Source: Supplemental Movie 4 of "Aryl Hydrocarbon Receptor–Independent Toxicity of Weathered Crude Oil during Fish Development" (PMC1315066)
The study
The authors expose zebrafish embryos to single polycyclic aromatic hydrocarbons or to weathered Alaska North Slope crude oil, and use morpholinos to test what the aryl hydrocarbon receptor pathway and CYP1A do in the response.

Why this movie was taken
It is part of the description of the heart in oil-exposed embryos. Live embryos are filmed by light microscopy at high magnification, in lateral view with anterior to the left; no fluorescent marker. Two clips run one after the other: first an embryo kept in effluent from clean gravel (label CGE-exposed, the control), then one kept in effluent from oil-coated gravel (label OGE-exposed), both at 42 h postfertilization (standard stage at 28.5°C). Exposure began at 4–8 h. Arrowheads mark the ventricle (V) and the bulbus arteriosus (BA), an elastic chamber that moderates flow from the ventricle. Frame interval and scale are not given.

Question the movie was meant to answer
How do the walls of the ventricle and bulbus arteriosus move in each embryo, and does this differ between the two treatments?

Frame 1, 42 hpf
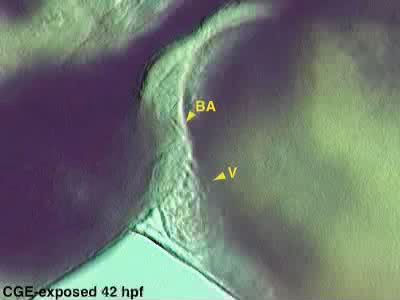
The control embryo's heart is at the outflow end of a looped, beating tube, wedged between the head, probably the out-of-focus pigmented eye, and the yolk. At this age zebrafish ventricular myocardium is known to be only about one cell thick, lined by endocardium with cardiac jelly between. An action potential passing from atrium to ventricle releases calcium in each myocyte, the wall shortens, and blood is driven into the bulbus arteriosus (BA). The BA should stretch as it fills and recoil as the ventricle relaxes, smoothing flow to the aortic arches; its smooth muscle matures later, so its wall is still simple here.

The two clips test whether oil-derived polycyclic aromatics, present since before the heart formed, alter this paired motion. A weak or mistimed ventricle would be expected to leave the BA less distended, and a malformed wall could also limit its movement.

The control heart lies close against its neighbours, with only a small clear wedge beside the ventral body wall, so this plane gives no sign of marked pericardial edema. The BA arrowhead points to a crisp wall, whereas the ventricular arrowhead lies just off the sharp tissue edge, in a blurred zone. The ventricle may be contracted or its wall out of focus; one frame cannot fix the beat phase.

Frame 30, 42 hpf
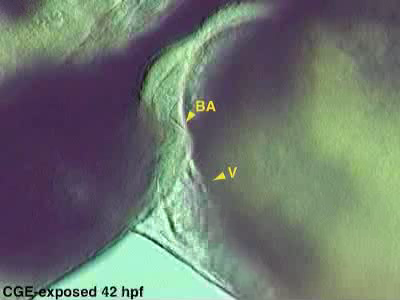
The control ventricle is cycling regularly, as expected if its myocytes are activated rhythmically: the dark boundary of the heart region beside the ventral body wall draws away and returns about six times in this interval, roughly every five frames, with no dropped cycle. Each time it withdraws, the clear wedge in front of it, probably pericardial fluid, widens, the granular ventricular region narrows and becomes smoother, and a grey, wall-like band stands out near its yolk-facing edge. Myocardium pulling inward and expelling blood cells could do this, but so could the wall swinging through the focal plane, and compression hides fine detail here.

The bulbus arteriosus moves much less. Its bright outer wall stays at its arrowhead, while a thin line just inside and below it shifts slightly back and forth. This shift recurs only about three times, close to once for every two ventricular excursions, so the bulbus does not simply copy each movement of the ventricle. Whether it is filling and recoil or tugging cannot be told from this plane.

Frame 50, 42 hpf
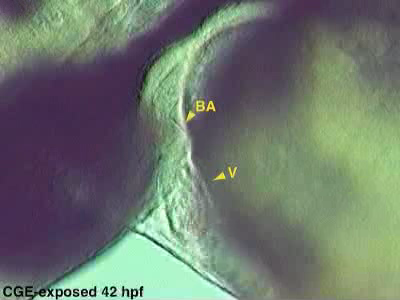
The control ventricle keeps a steady rhythm, which fits repeated activation of its myocardium: the dark boundary beside the ventral body wall withdraws and re-advances about four times here, ruling out slow drift. Each cycle is asymmetric. The boundary draws back over about two frames, stays back for one or two, and then returns within about one. In other embryos at 2 days, video edge tracking found the ventricular wall moving faster in relaxation than in contraction (PMC2291041), so the slower withdrawal is probably systole and the fast return probably filling.

When the boundary is back, grey, wall-like streaks appear on the yolk-facing side, nearer the ventricular arrowhead; when it advances, granular tissue, perhaps including blood cells, fills more of the region. Both edges seem to shift toward the yolk together, so the heart is probably swinging or twisting as well as changing volume, which keeps the phase assignment provisional.

The bulbus arteriosus wall stays put at its arrowhead, and only the thin line just inside it shifts, about twice, at the slower pace seen before.

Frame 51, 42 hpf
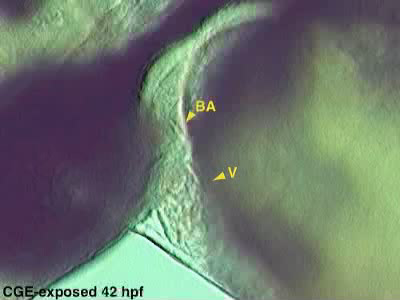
The control ventricle makes the fast half of its cycle: within a single frame its dark boundary springs back toward the ventral body wall, covering its whole travel, and the clear wedge narrows. The preceding withdrawals took about twice as long. A return quicker than the withdrawal is what relaxation and filling would give, since ventricular wall motion in 2-day embryos is known to be faster in diastole than in systole (PMC2291041). Coarse granular tissue now occupies the region behind the boundary, and the grey streaks that had reached toward the ventricular arrowhead have largely withdrawn.

The granules could be blood cells in a refilling lumen, but could equally be wall tissue rotated into focus, and the whole picture is also refreshed at this frame, which sharpens texture everywhere. Because the yolk-facing edge moves anteriorly along with the boundary, displacement or twisting still accounts for part of the change.

The tissue between the ventricle and bulbus arteriosus broadens slightly on its anterior side, so the motion reaches toward the outflow end. At the bulbus arrowhead the wall straightens only marginally, with no clear distension or recoil.

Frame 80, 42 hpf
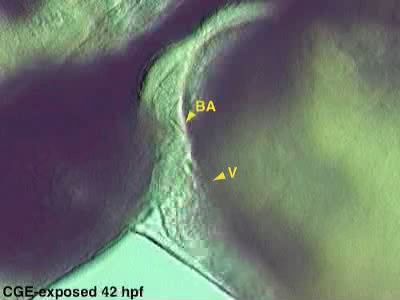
The control ventricle runs through about six more excursions at an unchanged pace, as expected of myocardium driven by a steady pacemaker. In each, its dark boundary draws away from the ventral body wall, holds briefly while the clear wedge is widest, then springs back faster than it left. Near the ventricular arrowhead, grey streaks appear on the yolk-facing side during withdrawal and give way to granular tissue on the return.

Blood cells leaving and re-entering the lumen would give this alternation, and together with the quick return it favours withdrawal as systole. No individual cell can be followed, however, and the yolk-facing edge moves the same way as the boundary, so swinging or twisting could change the texture too.

The junction with the bulbus arteriosus shifts and sharpens with every ventricular excursion. At the bulbus arrowhead the bright outer wall hardly moves, while the thin line just inside it shifts about three times, again close to once for every two ventricular excursions and over only about 1% of the field width. Tugging by the ventricle would be expected to repeat every time, so it does not fully explain this slower motion.

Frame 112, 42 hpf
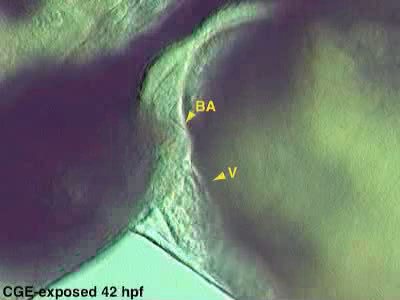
The control ventricle completes about five more excursions at the same steady pace, and then all motion stops at once, in the heart and everywhere else, for the last few frames. Simultaneous stillness is best explained by a held image at the end of the clip, so it is no evidence of a pause between beats.

While it moves, the dark boundary near the ventral body wall withdraws toward the yolk and springs back as before. On the opposite side, loose grey streaks repeatedly give way to a thin, two-edged band that runs from the junction with the bulbus arteriosus past the ventricular arrowhead. This band is probably the ventricular wall turned into focus, and its thinness fits a myocardium about one cell thick. The granular texture is sometimes coarse while the boundary is drawn back, so texture alone is a poor guide to blood ejection; the granules may be largely wall cells at different focal depths.

The bright bulbus wall barely moves at its arrowhead, and the thin line inside it makes its small shift two or three times, still slower than the ventricle.

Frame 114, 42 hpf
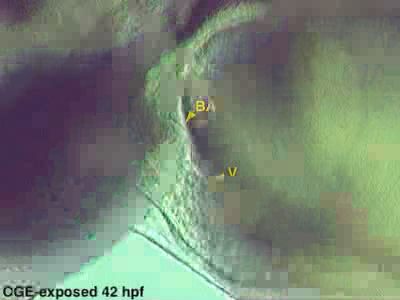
The control heart does not move here. Its outline is the still image that closed the control clip, so nothing in this moment is a beat. The long, tilted dark line that seems to extend from the ventricular boundary, running more nearly parallel to the body wall, is probably the oil-exposed embryo's body wall beginning to show through, because the two embryos are mixed in this view.

The bulbus arteriosus keeps its bright wall at the arrowhead only because the control picture has not yet been replaced there. The pale zones spreading around the head and body wall likewise come from the clip change and are not fluid accumulation or tissue loss. This moment gives no evidence about the effect of oil on either chamber.

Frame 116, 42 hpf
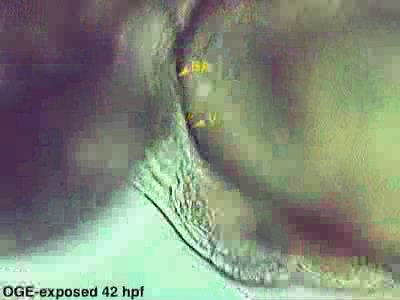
The oil-exposed embryo now replaces the control, so the changes here are differences between two animals and cannot be read as a contraction in either heart. Its ventral body wall is probably the long dark curve now sharply in focus, with streaky, granular tissue packed behind it that narrows into the gap between head and yolk. The ventricle and bulbus arteriosus arrowheads point to one nearly continuous, smooth yolk-facing edge, and no wide clear fluid space separates the tissue from the body wall, so this plane shows no obvious pericardial edema.

Tricyclic aromatics in crude oil are known from other work to disturb cardiac rhythm and contraction (PMC4979050), and weak ventricular ejection would probably leave the bulbus less stretched. Nothing here tests that until both walls can be followed through cycles.

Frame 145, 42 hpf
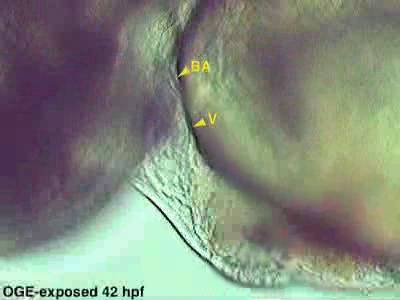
The oil-exposed heart is beating regularly, with six to seven cycles in this interval and none dropped. In the corner between the head and the ventral body wall, a dark boundary draws away from the body wall, holds, and returns each time, opening a narrow pale band in front of it. This is probably the counterpart of the control's ventricular boundary, and its travel is similar, about 2% of the field width, so this part of the heart is not obviously hypokinetic. The body wall stays almost fixed, so the motion is internal. Streaks and granules behind the boundary shift with each cycle, but compression hides whether they are wall or blood cells.

At the ventricular arrowhead the yolk-facing edge moves only slightly, under 1% of the field width, but in step with the same rhythm.

The bulbus arteriosus shows the most striking change. A thin pale line at its arrowhead sweeps toward the yolk edge and back again three or four times, roughly once for every two ventricular cycles, over about twice the distance of the control's line. Larger wall movement could reflect altered ventricular pressure or a laxer wall, though a different plane of view could also enlarge it.

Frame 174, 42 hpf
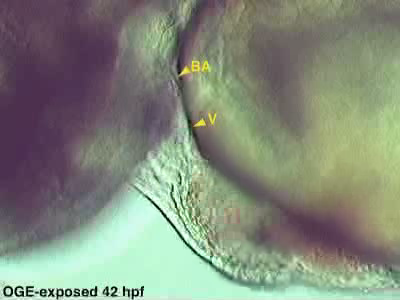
The oil-exposed heart continues to beat, with six to seven regular cycles. The boundary beside the ventral body wall withdraws and returns in each, and tissue on the inflow side of the ventricular arrowhead creases with it: wavy streaks gather into steeper, darker folds, blur, and sharpen again at the same pace. Because the folding repeats with the cycle while the body wall and yolk edge stay put, a beating chamber is probably driving it. In this position the tissue could be the ventricle's inflow end, the atrium, or the pericardial lining over them, and it cannot be identified. The blocky tint behind the folds is compression and carries no information about blood.

At the ventricular arrowhead the yolk-facing edge makes a small excursion with every cycle. The bulbus arteriosus line beside its arrowhead sweeps toward the yolk and back about three times, once for roughly two ventricular cycles, moving fully away from the edge between strokes. So motion does reach the outflow in this embryo, and the bulbus wall is mobile. Whether each stroke is filling, recoil or displacement by the ventricle remains open, because the opposite wall is not clear enough to measure a width.

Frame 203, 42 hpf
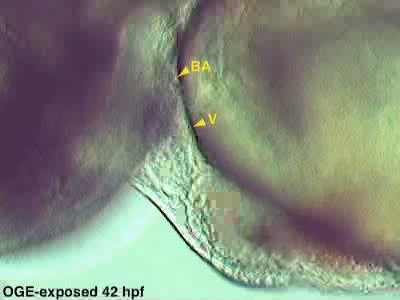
The oil-exposed heart keeps the same rhythm through six to seven more cycles, with no pause or skipped beat. On the inflow side of the ventricular arrowhead the tissue creases and smooths once per cycle: dark folds running roughly along the body wall sharpen, flatten into finely granular tissue and return, at times as a single scalloped edge farther from the body wall. A thin wall or lining would do this if it slackened and was pulled taut as the chamber beneath it changed volume, though focus shifts and coarse compression behind the folds keep the phase unknown.

The ventricular edge at its arrowhead still moves slightly with every cycle. Near the bulbus arteriosus, the thin line again sweeps toward the yolk and back about three times, so outflow motion persists and is plainly larger than the control's small shift. In isolated cardiomyocytes of other fish, crude oil is known to disturb calcium cycling and block Erg potassium channels (PMC4979050), which could weaken or prolong ventricular contraction and so change the pressure reaching the bulbus. This view shows wall motion only and cannot test that mechanism.

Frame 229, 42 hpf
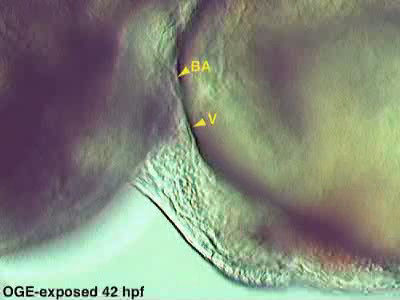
The oil-exposed heart beats for about four more cycles at its steady pace, and then everything in the view freezes together for the last nine or ten frames. Chambers, folds and bulbus stop in the same frame, and the control clip also closes on a still picture, so this is almost certainly a held image and not cardiac arrest or a pause.

Until then, the tissue on the inflow side of the ventricular arrowhead creases, draws into a scalloped edge and relaxes once per cycle, as a wall or lining would over a beating chamber. It happens to be held in a finely granular, lightly creased state.

The yolk-facing edge at the ventricular arrowhead moves slightly with each cycle. The bulbus arteriosus line sweeps toward the yolk edge and back twice more before the freeze, then stands still, bowed slightly anteriorly between the two arrowheads. Its excursion is about twice the control's, so the two embryos do differ in visible bulbus motion. Altered ventricular pressure could explain that, but one embryo per treatment and a different orientation leave the cause open.

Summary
At 42 hpf the zebrafish heart is a looped tube. The atrium fills a ventricle whose myocardium is known to be about one cell thick, and the ventricle ejects blood into the bulbus arteriosus. Smooth muscle appears in the bulbus only at about 4 days (PMC4735684), so its wall is still simple here. Absolute heart rates are unknown, but cycles can be counted in frames.

In the control clip the ventricular region cycles about 21 times, every 4.85 frames, without a dropped cycle. Its boundary near the ventral body wall withdraws over about two frames, stays back, and returns within one, while a clear wedge, probably pericardial fluid, widens and narrows. Relaxation is known to be faster than contraction at this age (PMC2291041), so withdrawal is probably systole, although swinging also contributes. The outer bulbus wall stays put and a thin line inside it shifts slightly.

In the oil clip the heart also beats steadily, every 4.45 frames. A boundary near the body wall withdraws and returns over a similar distance to the control's, and inflow-side tissue creases with each cycle. A line at the bulbus arrowhead sweeps widely. Each clip ends on a held image.

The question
The movie answers it in part. The clearest difference is in the bulbus arteriosus: its thin line moves over about 2–3% of the field width in the oil-exposed embryo, against about 1% in the control. The ventricle differs less. Its boundary near the body wall travels 2–3% of the field in both, whereas the yolk-facing edge at the ventricular arrowhead moves less in oil (under 1%) than the control's streaky wall, which is hard to track. If both clips play at one rate, the oil-exposed heart cycles about 9% faster, so these views show neither bradycardia nor skipped ventricular cycles.

Larger bulbus movement could reflect altered ventricular pressure or a laxer wall. One embryo per treatment, different orientation or focus, and no scale leave the cause open. The view between the clips mixes both embryos and is no evidence.

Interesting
1. In both embryos the bulbus line repeats only once for about every two ventricular excursions (9.7 and 8.9 frames). Because the control does it too, it is not an oil-induced conduction block. Either each heartbeat moves the ventricular region twice, or the bulbus responds to alternate beats. Confidence is high for the ratio and low for the cause. High-speed films of labelled atrium, ventricle and bulbus would decide.

2. The oil-exposed embryo has a steady reddish zone along the ventral yolk, behind the heart. A similar zone lies there in several 48 hpf embryos of a companion movie, so it probably includes blood on its way to the heart, though out-of-focus dark tissue adds to it. Pooling from weak output is possible, but confidence is low. An erythrocyte reporter with flow tracking would test this.

3. The inflow-side folds in the oil-exposed embryo repeat with every cycle. They could be chamber wall or a slack pericardial lining over it. Confidence is low, because the control view shows less of this region. Matched light-sheet films of myocardial and pericardial reporters would identify the layer.

